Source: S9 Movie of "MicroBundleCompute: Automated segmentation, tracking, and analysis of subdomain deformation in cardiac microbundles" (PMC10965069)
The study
The authors present open-source software that tracks natural image texture by optical flow in movies of beating engineered heart tissue, and computes displacement and strain.

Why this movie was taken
It is a sample software output for Example 5 of "Type 2" data (FibroTUG): human iPSC-derived cardiomyocytes on a soft, aligned electrospun fibre matrix suspended between two PDMS cantilevers, contracting spontaneously at 37°C. The grey image is label-free (almost certainly brightfield; one of the 24 examples is phase contrast). It was rotated to set the tissue's long axis horizontal. Each of the 14 circles (2 rows of 7) marks a tissue subdomain; its colour is the average Green-Lagrange strain along the horizontal axis (Ecc; colour bar, about +0.01 dark blue to -0.11 dark red; negative means shortening). Strain is measured relative to the first frame of each beat. Frame and beat numbers are printed (frames 78-396, beats 0-4); acquisition was about 65 Hz. No scale bar.

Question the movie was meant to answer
How does horizontal strain vary between subdomains and over time as the tissue beats?

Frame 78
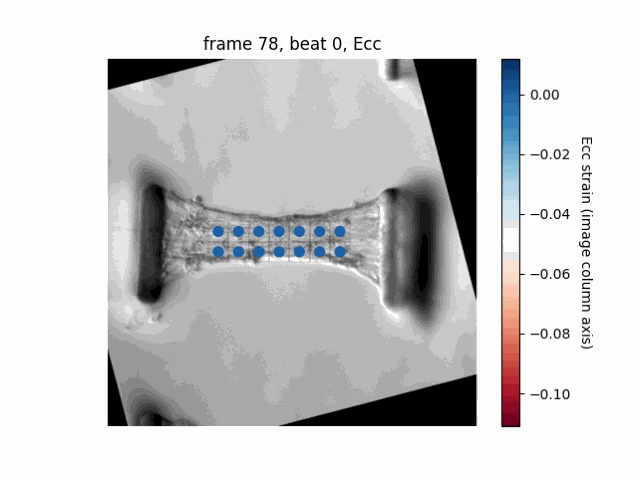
Human iPSC-derived cardiomyocytes have formed a thin strip of heart muscle along an aligned fibre matrix slung between two flexible PDMS cantilevers, the dark blocks at either end. In such tissues generally, the fibres guide cells and their myofibrils to lie along the strip. Each spontaneous action potential admits calcium and triggers more from the sarcoplasmic reticulum; calcium binds troponin, myosin pulls on actin, and sarcomeres shorten until calcium is pumped away. Gap junctions normally spread excitation from cell to cell, while the cantilevers bend under the pull and help restore length, acting as an elastic load. Because the cells are joined in series, a stronger region can shorten at the expense of a weaker one. The experiment asks how evenly lengthwise shortening is shared among 14 subdomains of the central strip.

The tissue is probably between beats, in its diastolic state. All subdomains read about zero strain, but this frame appears to be the reference for beat 0, so that uniformity is set by definition and does not prove full relaxation or equal resting sarcomere length. The strip narrows at mid-span and flares toward both cantilevers, as expected of a tissue under resting tension from cells and matrix pulling inward between fixed ends.

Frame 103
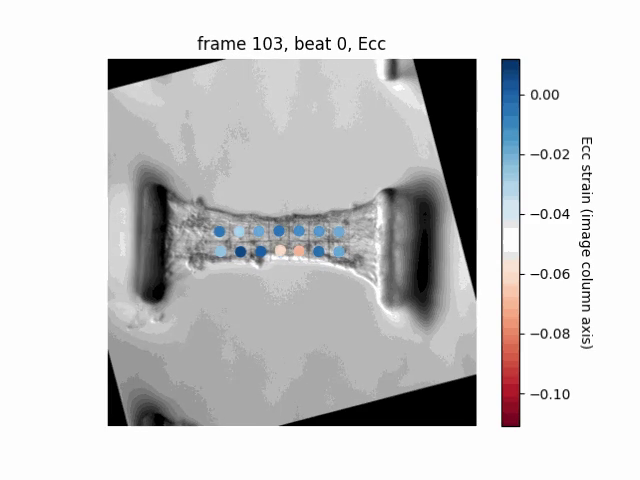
The cardiomyocytes have left diastole and are now contracting against the cantilevers. Strain stayed near zero to frame 97, roughly 0.3 s, which supports the earlier reading of rest. Shortening appeared at frames 98-99 and deepened by frame 103, while both cantilever edges moved inward. This fast onset fits calcium release switching on cross-bridges throughout the strip; excitation probably crosses such a small tissue too quickly for this sampling to reveal a wave.

Shortening is uneven. Two neighbouring mid-span subdomains in the lower row have reached about -0.06 to -0.07, while most others are between zero and -0.03. The subdomain just to their left has hardly changed, the next one along has lengthened slightly (about +0.006), and one on their right lengthened to about +0.01 at onset before returning near zero. Stronger or earlier-activated cells are probably stretching weaker neighbours in series, although local matrix stiffness or tracking near the tissue edge could contribute.

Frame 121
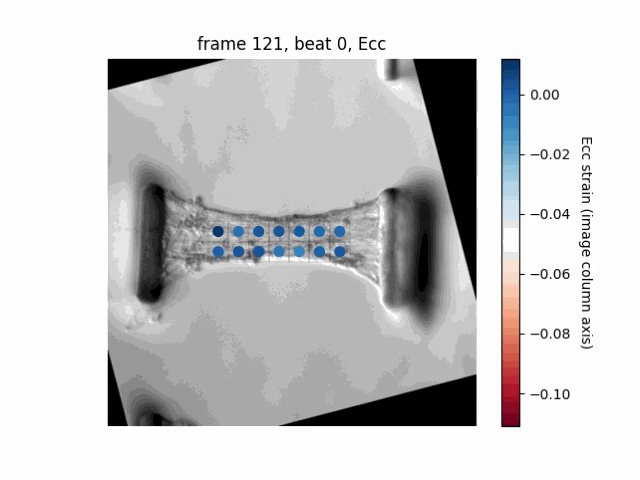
The cardiomyocytes have passed peak contraction and nearly completed relaxation. Shortening peaked around frames 108-111, roughly 0.2 s after onset, then mostly vanished within about 0.1 s as the cantilevers sprang back outward. At peak the gap between them closed by nearly 4%, the left one moving about twice as far as the right, so it is probably more compliant or gripped differently. Calcium is probably being returned to the sarcoplasmic reticulum and expelled by sodium-calcium exchange, letting cross-bridges detach while the bent cantilevers and stretched matrix re-lengthen the cells.

The uneven pattern persisted through the peak. The stronger mid-span lower-row subdomain reached about -0.11, its left neighbour about -0.085, and one upper-row region near the left end about -0.06. The lower edge agrees: its left half slid toward mid-span almost as a block, while the upper edge opposite hardly moved near mid-span. The third lower-row subdomain shortened by only about 0.01 and the second merely lost its lengthening, so their cells probably contract weakly or late. The subdomain right of the strongest one held about -0.05 to frame 114 while that one eased, consistent with delayed activation or release from its neighbour's pull. The upper-left subdomain now reads slightly longer than its reference, perhaps stretched by slower-relaxing neighbours, though tracking error could contribute.

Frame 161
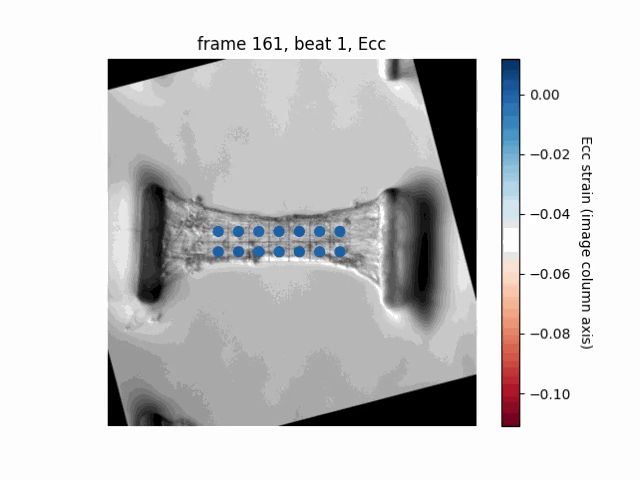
The cardiomyocytes have finished relaxing and are resting in diastole, with neither cantilever moving appreciably. Relaxation had a fast phase, then a slow tail: by frame 128 most subdomains were near zero, but the strongest lower-row one still read about -0.005 at frame 141, roughly half a second after peak. Its cells probably have the most shortening to reverse, or clear calcium and detach cross-bridges more slowly; viscous matrix recoil or tracking drift could also leave such a small residue. The upper-left region's extra length fell from about +0.01 to +0.006 by frame 128 and then stopped fading, so a brief passive stretch by neighbours does not fully explain it; creeping matrix or tracking error may hold it there.

The software began beat 1 at frame 142, resetting strain to zero and so hiding these residues. Strain then stays flat through frame 161, about 0.3 s, supporting true mechanical rest. In iPSC-derived cardiomyocytes generally, low inward-rectifier current permits spontaneous firing (PMC6990378); pacemaker currents and sodium-calcium exchange probably depolarize the membrane slowly and are bringing on the next beat, unseen here.

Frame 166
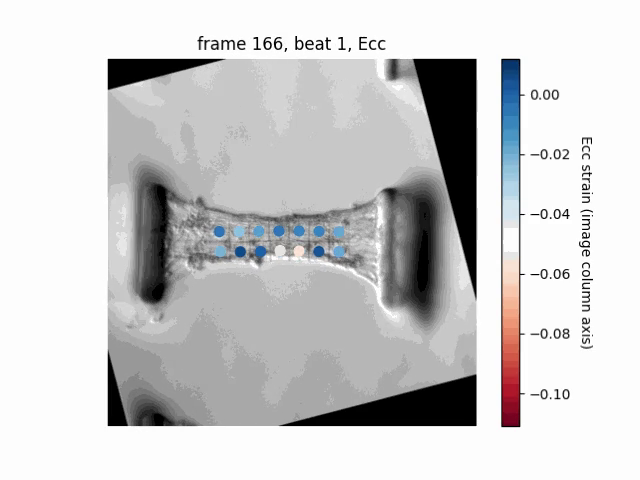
The cardiomyocytes have fired again, and beat 1 is in its upstroke. Shortening begins at about frame 162, roughly 64 frames after the previous onset, so this tissue is pacing itself at about one beat per second.

The pattern of beat 0 returns after the strain reference was reset. The same two mid-span lower-row subdomains lead, reaching about -0.045 and -0.055 within some 60 ms, while most others reach only about -0.01 to -0.025. This repeatability favours a fixed local difference, such as cell density, myofibril alignment or matrix stiffness, over random tracking error, although an edge-related tracking bias would repeat too.

The left member of the pair shortens first, then its right neighbour overtakes it. That may reflect slightly earlier activation, but the lead is only about one frame. The region right of the pair lengthens at onset, peaking near frames 163-164, then starts to recover while the pair still shortens. Its cells are probably stretched first, then develop enough force of their own to resist.

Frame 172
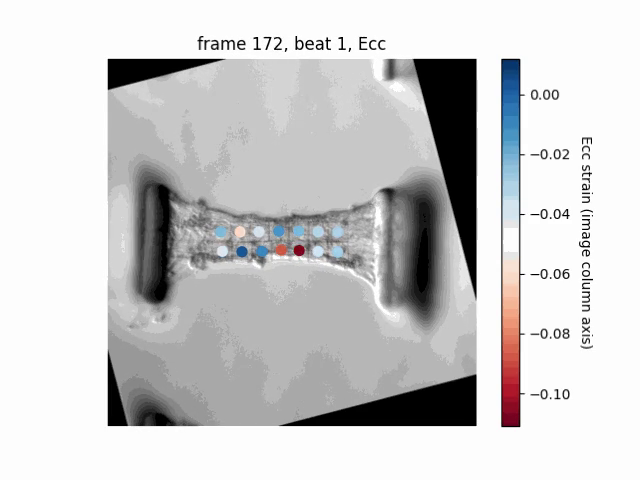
The cardiomyocytes are completing their upstroke and nearing peak contraction, about 0.15 s after onset. Nearly every subdomain shortens further as both cantilevers are drawn inward. The strongest lower-row region goes from about -0.055 to -0.11 and its left partner to about -0.085, matching their beat 0 peaks. Shortening in the strongest region slows over the last few frames, probably because cantilevers and stretched matrix resist more as they deform, shorter sarcomeres produce less force, and calcium may already be falling.

The subdomain right of the pair moves from near zero to about -0.035, still shortening steadily while the strongest one slows. This supports the idea that its cells were stretched first but contract themselves, either late or once their neighbour's pull levels off. The second lower-row region from the left stays at or just above zero, so its cells probably develop too little force to shorten against neighbours, although a stiff matrix patch or tracking bias could also hold it there.

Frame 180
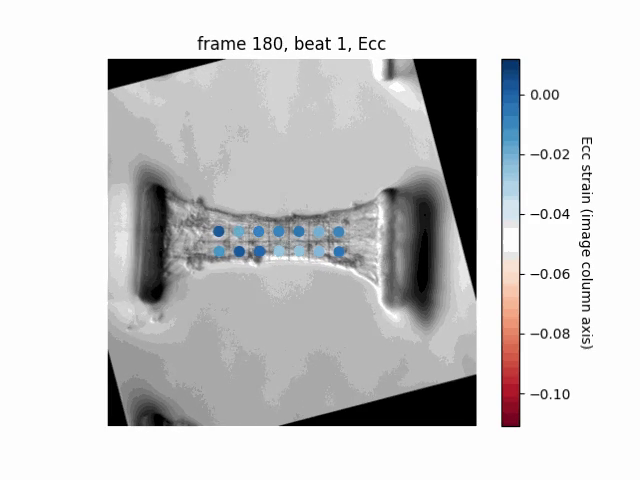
The cardiomyocytes have passed the peak of beat 1 and are relaxing. Shortening in the strongest lower-row region holds near -0.11 until about frame 175, eases to about -0.08 by frame 177, then drops to about -0.025 by frame 180 as both cantilevers spring outward. Falling calcium probably thins out the attached cross-bridges until the tissue can no longer hold the bent cantilevers, whose recoil then speeds re-lengthening. Isolated cardiac myofibrils also relax slowly, then quickly once a few weaker sarcomeres suddenly give (PMC7932984).

Relaxation is staggered. The region right of the strongest one goes from about -0.04 at frame 173 to -0.05 by frame 174 and holds it through frame 177 while that neighbour is already lengthening, then relaxes too. This repeats beat 0 and fits later activation or a lighter opposing pull, which strain alone cannot separate. The upper-left region eases early and is back near zero, while the lower-row mid-span cells remain slightly shortened, so early relaxers are probably being stretched by cells still holding tension.

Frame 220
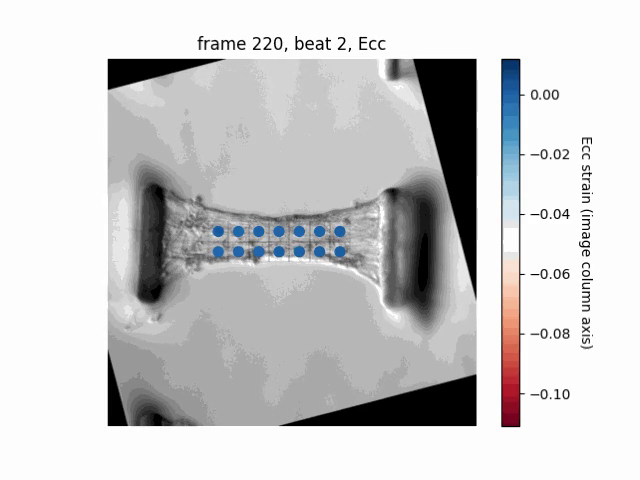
The cardiomyocytes have completed relaxation and are back in diastole, again with a fast phase and a slow tail. By frame 187 most subdomains are close to zero, but the strongest lower-row region reads about -0.01 then and about -0.005 at frame 200, some 0.4 s after peak. The same region lagged in beat 0, which favours a local property, such as slower calcium removal or cross-bridge detachment, or viscous matrix, over random drift.

The upper-left region lengthens to about +0.01 by frame 187, then eases without fully recovering by frame 200. Neighbours are by then nearly relaxed, so active stretch by them is probably not the whole cause; slow matrix recoil or tracking error may contribute.

Beat 2's reference is set at frame 205, erasing these residues. Strain then stays flat through frame 220, indicating mechanical quiet. At the earlier spacing, the next contraction is due near frame 226, so pacemaker depolarization is probably under way, unseen here.

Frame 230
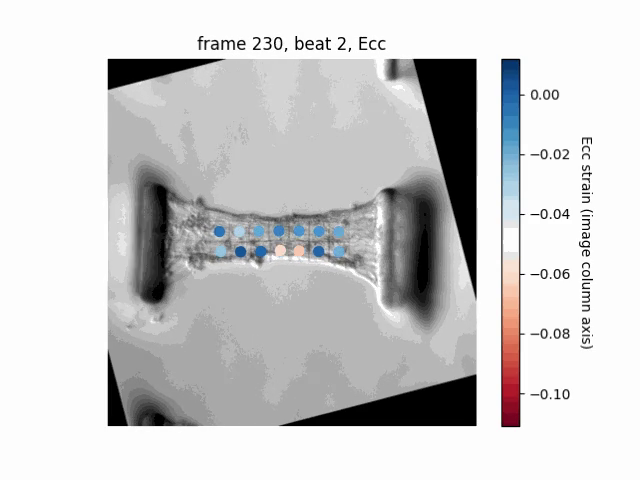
The cardiomyocytes have fired a third time and are in the upstroke of beat 2. Shortening begins around frames 225-227, some 63-65 frames after the last onset, so the tissue's own pacemaking is holding at about one beat per second.

The same two mid-span lower-row subdomains lead, and the left one is again slightly ahead at frame 227 (about -0.03) before the right one overtakes it by frame 230 (about -0.065 against -0.055). The region to their right lengthens to about +0.01 at frame 227, then returns to near zero as the pair keeps shortening, again as if stretched first and then resisting.

Such close repetition across three beats suggests that each action potential recruits the same cells in nearly the same order, and that their calcium stores refill to a similar level in diastole. The upper-left region barely shortens while its right neighbour reaches about -0.03, so its cells are probably weaker, later-activated or held by stiffer matrix.

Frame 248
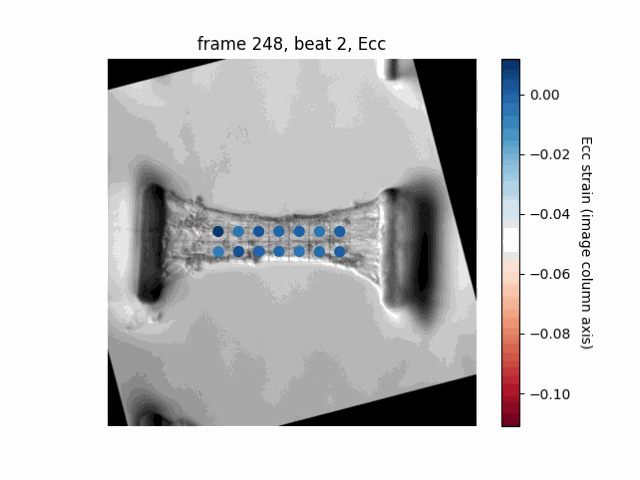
The cardiomyocytes have completed the peak of beat 2 and most of its relaxation, with strains close to those of earlier beats. The strongest lower-row region reaches about -0.11 at frame 236, holds near -0.10 at frame 239, then falls to about -0.04 by frame 242 as the cantilevers recoil. Most subdomains are near zero by frame 248, so calcium removal and cross-bridge detachment probably keep similar timing from beat to beat.

The region right of the strongest one again shortens late, reaching about -0.05 by frame 237 and holding it to frame 241. The upper-row region directly above it also holds its peak late, at about -0.04 to frame 241, and both keep most of their shortening at frame 242, when the right end has lost about half in the lower row and most in the upper. A late-contracting band may therefore span the strip, through later activation or slower relaxation.

The upper-left region does shorten, to about -0.02, but is back near zero by frame 242 and slightly stretched by frame 245. Its right neighbour, still shortened at frame 242, may begin that stretch, although the extra length persists at frame 248, when the neighbour is nearly relaxed.

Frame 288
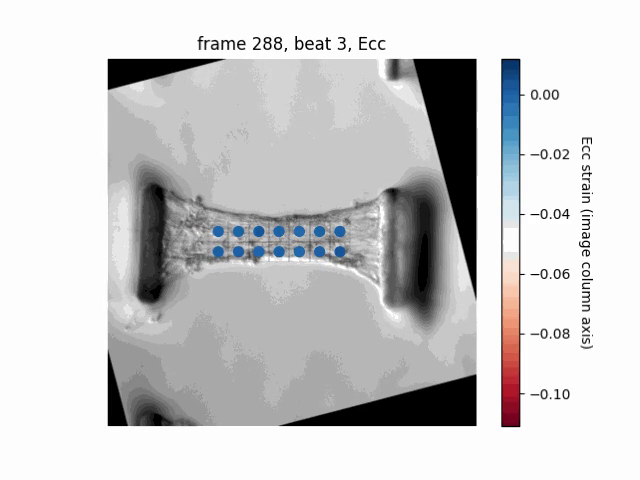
The cardiomyocytes have finished relaxing from beat 2 and are resting in diastole, with the cantilevers back at their resting spacing. The strongest lower-row region is still very slightly shortened (about -0.005) at frame 255 but close to zero by frame 268, so its slow tail appears for a third time and does resolve.

The upper-left residue is more stubborn. That region stays slightly lengthened, by about 0.006, through frame 268, about 0.5 s after peak, while its right neighbour stays about 0.005 short. This pairing suggests that length has shifted between adjoining regions and has not yet returned, perhaps through viscous matrix or uneven residual tension. Tracking error at their shared boundary would give the same pair, so active stretch remains unproven.

Beat 3's reference is set at frame 269, erasing these differences. Strain then stays flat through frame 288, indicating mechanical quiet. At the previous spacing the next contraction is due near frame 290, so pacemaker depolarization is probably nearing threshold, unseen here.

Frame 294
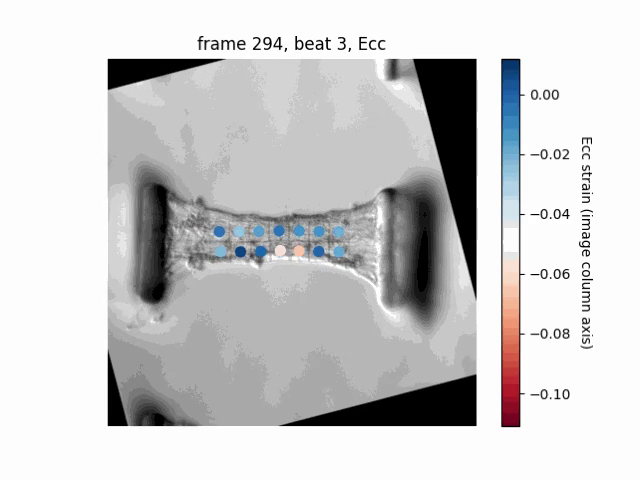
The cardiomyocytes have fired a fourth time and are in the upstroke of beat 3. Shortening begins at frame 290, as the earlier spacing predicted, so pacemaking remains regular at about one beat per second. Both cantilevers move inward by frame 294.

The strong mid-span lower-row pair now starts together and stays nearly matched through frame 292, before the right one pulls ahead by frame 294 (about -0.065 against -0.055). The left one's earlier lead is not clear here, which weakens the idea that it is activated first; small shifts in timing between beats or sampling may explain it.

Two regions flanking the pair respond differently. The one on its right lengthens from the first frame of shortening, peaks near +0.01 at frames 291-292, then returns to near zero, probably as its own force builds. The second lower-row region from the left keeps lengthening through frame 294, so its cells are probably still too weak, or too late, to resist being stretched in series, although tracking bias remains possible.

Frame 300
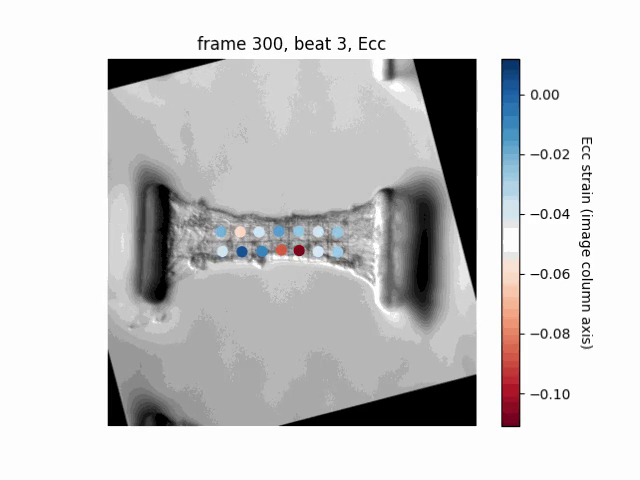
The cardiomyocytes have driven beat 3 close to peak contraction, about 0.15 s after onset, drawing both cantilevers to about their furthest inward position. The strongest mid-span lower-row region goes from about -0.065 to -0.11, gaining less with each of the last few frames, while its left partner reaches about -0.085. These values match earlier beats, so calcium release and local contractility are probably steady.

The region right of the pair changes from near zero to about -0.04 and is still shortening, as is the one above it, whereas the right-end regions level off near -0.025 by about frame 297. This again points to a late-contracting band rather than a simple end-to-end sequence.

The second lower-row region from the left stays lengthened, easing back only slightly from about frame 299, although the region directly above it shortens to about -0.06. Its cells may be gaining force late. The tissue's own edges show a matching contrast: the left half of the lower edge slides toward mid-span almost as a block, while the upper edge opposite it hardly moves near mid-span. The strip therefore appears to shear lengthwise, which suggests partly independent strands and makes a pure tracking fault less likely.

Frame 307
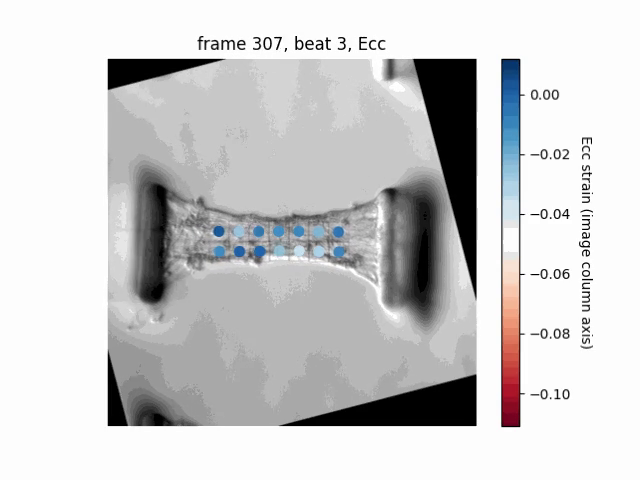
The cardiomyocytes have turned from peak contraction into the fast phase of beat 3's relaxation. The strongest lower-row region holds near -0.11 to frame 301, eases to about -0.09 by frame 304, then drops to about -0.035 by frame 307 as both cantilevers spring outward. Falling calcium is probably releasing cross-bridges until the stored elastic load takes over.

The late-contracting band is now also a late-relaxing one. The region right of the strongest one reaches about -0.05 at frame 301 and holds it to frame 305, the middle of its peak falling some 40 ms after its neighbour's. At frame 307 it and the region above it still keep roughly 60% of their shortening, against roughly a third in the strong pair. Its cells probably activate later or have longer calcium transients, though a lighter pull from relaxing neighbours would also prolong shortening. Because the strongest region loses its strain in proportion with its partner here, its slow tail in earlier beats need not mean slow calcium removal.

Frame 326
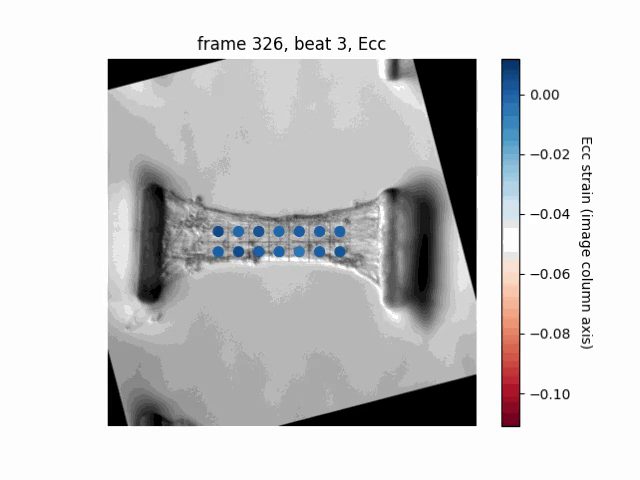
The cardiomyocytes have passed from fast relaxation into the slow tail of beat 3. Most remaining shortening disappears by frame 310 as the cantilevers finish most of their outward recoil, so few force-bearing cross-bridges probably remain.

The late-contracting band catches up quickly: the region right of the strongest one goes from about -0.03 to -0.01 within those three frames (about 45 ms). Its relaxation is therefore delayed but not sluggish, which fits a later contraction better than slow calcium removal. The strongest region is again the last to recover, at about -0.015 by frame 310, -0.01 at frame 314 and only about -0.005 by frame 326. Slow recoil of matrix that was compressed most could explain this, as could a little residual tension.

The upper-left region lengthens to about +0.01 at frames 310-313, and the third upper-row region lengthens less, while the region between them stays slightly short. All three then drift toward zero together, consistent with length being redistributed in series, though boundary tracking errors could produce the same pattern.

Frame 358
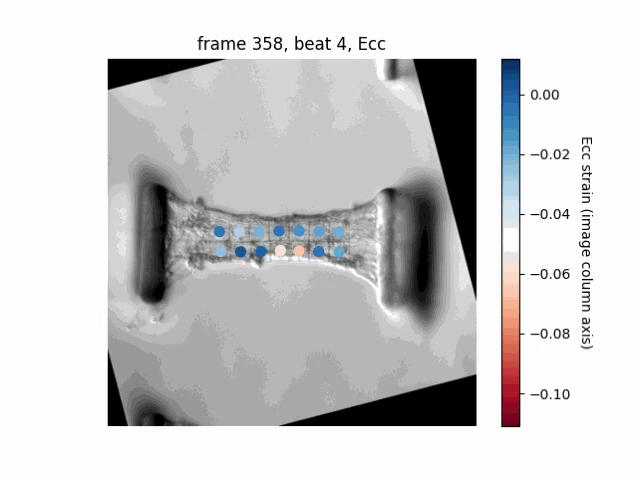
The cardiomyocytes have rested through another diastole and fired a fifth time, so beat 4 is in its upstroke. The strongest lower-row region still holds a trace of shortening (about -0.005) at frame 332, a fourth appearance of its slow tail, before the new reference at frame 333 erases it. Strain then stays flat to frame 352. Contraction begins at frames 353-354, as the earlier 64-frame spacing predicted, so the tissue's pacemaking remains regular.

By frame 358 both cantilevers have moved inward, and the strong pair reads about -0.055 and -0.065, matching beat 3 four frames after onset. The region directly above the left member has barely shortened (about -0.005), while shortening in the upper row is spread more widely, reaching about -0.03 near its left end. Both rows pull on the same cantilevers, so each may be reaching a broadly similar total shortening through different cells, consistent with partly independent strands, although edge tracking could exaggerate the contrast.

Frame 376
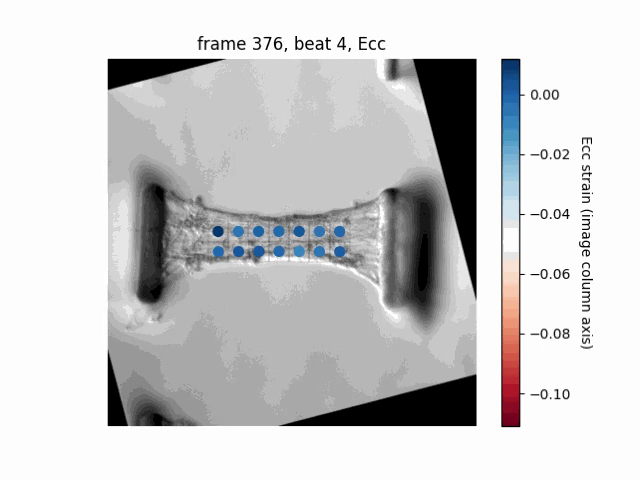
The cardiomyocytes have carried beat 4 through peak contraction and fast relaxation into its slow tail. The strongest lower-row region reaches about -0.11 at frame 364, roughly 0.15 s after onset, then eases to about -0.095 at frame 367 before falling to about -0.04 at frame 370. The cantilevers recoil as falling calcium probably releases cross-bridges. Matching peaks over five beats suggest steady calcium cycling.

The late band recurs: the region right of the strongest one reaches about -0.05 at frame 365 and holds it to frame 369, and at frame 370 keeps some three-quarters of that, against little more than a third in the strong pair.

The upper mid-span region that had barely shortened at frame 358 reaches about -0.015 to -0.02 and holds it through frame 370, so part of the contrast between rows was timing. Near peak the rows average roughly -0.035 (upper) and -0.045 (lower), giving only partial support to equal total shortening. By frame 376 the strongest region still lags at about -0.01 and the upper-left stays stretched, as after earlier beats.

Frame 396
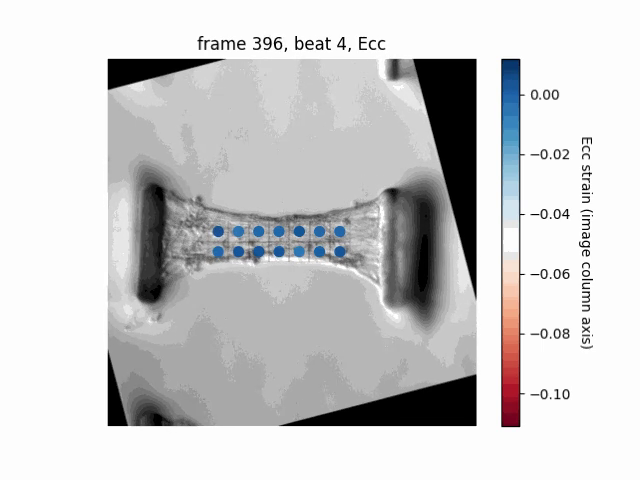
The cardiomyocytes are easing through the slow tail of beat 4 toward diastole, with both cantilevers back at their resting spacing. Cross-bridge force has probably fallen to a low resting level, and what changes now is the last sharing-out of length. The upper-left region's stretch fades from about +0.01 to under +0.005, while its right neighbour stays slightly short. The strongest lower-row region recovers only from about -0.01 to about -0.005 by frame 396, some 0.5 s after peak, although its left partner is already near zero.

So gradual a return, with the cantilevers still, fits viscous matrix creep or faint residual tension better than a new contraction; small tracking errors remain possible. At the earlier spacing, a sixth beat would be due near frame 418, after the movie ends.

Over five beats, the tissue has repeated an uneven but stable pattern: regular pacing, a strong mid-span lower-row pair, a late band beside it and weak regions stretched in series. Strain alone cannot separate cell strength from activation timing or matrix stiffness.

